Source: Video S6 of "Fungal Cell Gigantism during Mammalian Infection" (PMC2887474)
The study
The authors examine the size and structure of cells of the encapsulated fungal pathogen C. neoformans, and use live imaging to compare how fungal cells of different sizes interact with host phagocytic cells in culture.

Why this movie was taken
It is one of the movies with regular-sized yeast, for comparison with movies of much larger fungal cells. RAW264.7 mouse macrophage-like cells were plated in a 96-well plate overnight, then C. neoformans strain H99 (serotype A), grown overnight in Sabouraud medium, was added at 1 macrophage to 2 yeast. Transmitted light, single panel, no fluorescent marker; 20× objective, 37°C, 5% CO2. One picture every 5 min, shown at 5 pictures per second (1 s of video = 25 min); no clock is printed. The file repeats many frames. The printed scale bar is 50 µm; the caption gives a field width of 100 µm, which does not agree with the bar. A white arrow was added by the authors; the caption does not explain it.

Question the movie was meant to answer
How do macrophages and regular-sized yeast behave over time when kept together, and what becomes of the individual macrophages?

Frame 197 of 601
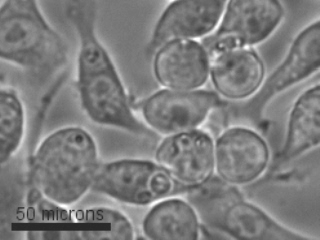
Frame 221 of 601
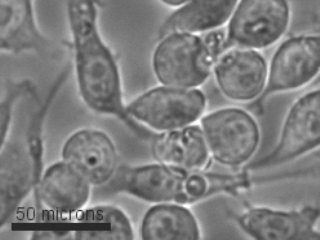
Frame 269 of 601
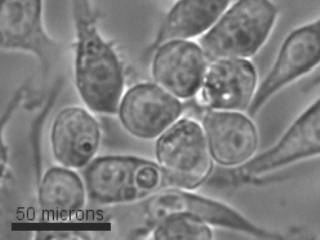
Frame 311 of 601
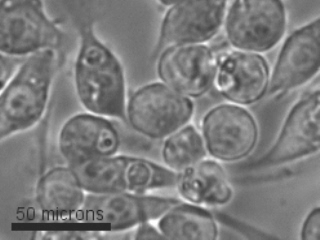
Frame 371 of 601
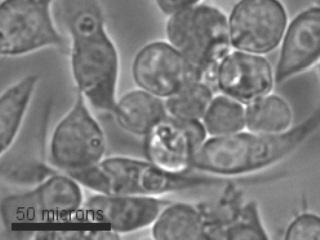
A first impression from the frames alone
Carriers stay round without a visible nucleus or metaphase plate for long before dividing. Seen: the left carrier is fully round by about 445 and divides only by 530, over two hours at 5 min per picture, with granular cytoplasm and no clear plate in the sampled frames. The first carrier also has an extended granular phase, though its start is vague. The smooth neighbour loses its nuclear outline, shows a clear band at 342 and is two cells by 359. Several cargo-free cells are round for hours too, but with nuclei visible, so roundness alone is not the measure. Inference: cargo may slow spindle assembly or chromosome alignment. Alternatives are early detachment, or a plate viewed face-on or out of focus.

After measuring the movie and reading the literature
One yeast-carrying macrophage divides unusually slowly
One of two macrophages carrying swallowed yeast went about two to three times longer without a visible nucleus before dividing than its two neighbours without yeast. The second carrier was borderline, the cause is untested, and the same file is published with two different time scales, so "over two hours" is not secure.

The tests that would tie the delay to yeast (labelled chromosomes, bead-fed and uninfected cells, a verified clock) cannot be run on this movie. What can be tested is how long each cell goes without a visible nucleus before it splits.

When an animal cell divides, its nucleus disappears, the cell rounds up, chromosomes line up, and it splits. The first reader suggested that two yeast-carrying macrophages spent unusually long in the nucleus-free phase.

I reduced the file to 201 distinct pictures and followed both carriers and two cargo-free neighbours. Nuclear loss was scored by eye and by how well the cell interior matches itself in the next picture, with 12 repeats under a fixed rule.

One of two carriers holds up. The left carrier took 35 pictures (34-35) from nuclear loss to furrow at f521; the right neighbour took 11. The first carrier is borderline: 22 by the rule, but its score recovers once, so 14-22. The left neighbour is timed only by eye (13-16) because the rule fails on it.

Several results go against the reading. A bottom-edge cell with no visible yeast stays round and granular for about 30 pictures without dividing. The missing plate means little: the left neighbour shows none clearly either, and the left carrier has a dark central cloud that may be chromosomes seen face-on. The left carrier's score also dips briefly while its nucleus is intact.

The time scale is unresolved. Videos S6 and S7 are the same file pixel for pixel, captioned 5 and 2 minutes per picture. S5 reference divisions take 5-6 pictures at a stated 5 minutes, which fits 2 minutes here; furrow speed and image change per picture fit 5 minutes. The left carrier took about 70 or about 175 minutes. The ratio to its neighbour stands either way.

The best reading is one macrophage with a prolonged mitosis. The long nucleus-free phase and the successful split are seen; mitosis itself is inferred, and the cause is untested. No other movie could test it.

The source paper mentions division and fusion, without timing in the passages read. The nearest work opened follows how dividing macrophages share Cryptococcus or beads. Others report failed division with Candida hyphae, aneuploidy after C. neoformans exposure and longer mitosis with an engulfed cell in mouse progenitors. Only the timing would be new, and it rests on one cell.

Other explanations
1. Cargo physically or chemically slows alignment (about 12%). For: the longest completed division of those timed is in a carrier, with the yeast vacuole at one pole. Against: 1 of 2 carriers only, and a cell with no visible yeast is also long. Untested.

2. Early detachment with an intact nucleus hidden by focus (about 15-20% for the left carrier). For: phase contrast only, and the cell lifts as it rounds. Against: the nucleus fades at p139-142 while the cell is still elongated, about 5 pictures before rounding.

3. Plate present but face-on or out of focus (about 60% as the reason none is visible). For: a dark central cloud from p155, and no clear plate in the left neighbour either. So absence of a plate is not evidence of misalignment.

4. Wrong clock (about even that the file is really the 2-min S7 movie). For 2 min: right neighbour 11 pictures here, S5 references (captioned 5 min) 5-6, which agree at about 22 and 25-30 min; the arrow marks a yeast inside a macrophage. For 5 min: furrows complete within 1-2 pictures as in S5, and image correlation per picture is similar (0.634 vs 0.623). The ratio between cells is unaffected.

5. Imaging stress slowing divisions in this field generally, if the clock is 5 min.

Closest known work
Nearest: PMC2535564 (passages opened). Time-lapse at 4 min of macrophage-like cells dividing with Cryptococcus (including H99) or beads. Same situation; it measures cargo distribution, daughter fusion and extrusion. The passages returned gave no mitotic duration. What would be left as new is only the timing, which here rests on one cell.

PMC3430961 (opened in full): Candida hyphae cause failed macrophage division (35.9% against 0.9%), with possible spindle obstruction suggested. Differs: failed separation, hyphae, another fungus, no pre-separation timing.

PMC3291658 (passages opened): serotype A C. neoformans disrupts the macrophage cell cycle and causes aneuploidy, with fewer mitoses, at 48-72 h and with negligible uptake. Differs: no timing of single mitoses, no link to cargo.

PMC9816111 (passages opened): mouse progenitors with an engulfed cell take 76 min to divide against 55 min. Same principle; different cell and cargo.

PMC6855566 (abstract only): altered endosome size disturbs spindle orientation.

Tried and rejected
Roundness as a clock: rejected, because neighbours are round with nuclei visible for long periods. A coarse-texture fraction did not separate stages. The fixed correlation rule failed on the left neighbour (8 of 12 runs at 70%), so that cell is timed by eye only. The upper cell dividing at p134 was not used: nucleus unreadable, touching bright yeast. The multi-yeast phagocyte dividing at p103-104 was not timed: nuclear loss ambiguous. S5 cell a (divides p136) was not used: interior too granular. S7 as a repeat: rejected, same file. Resolving the clock from yeast multiplication failed: the arrowed yeast did not visibly multiply.

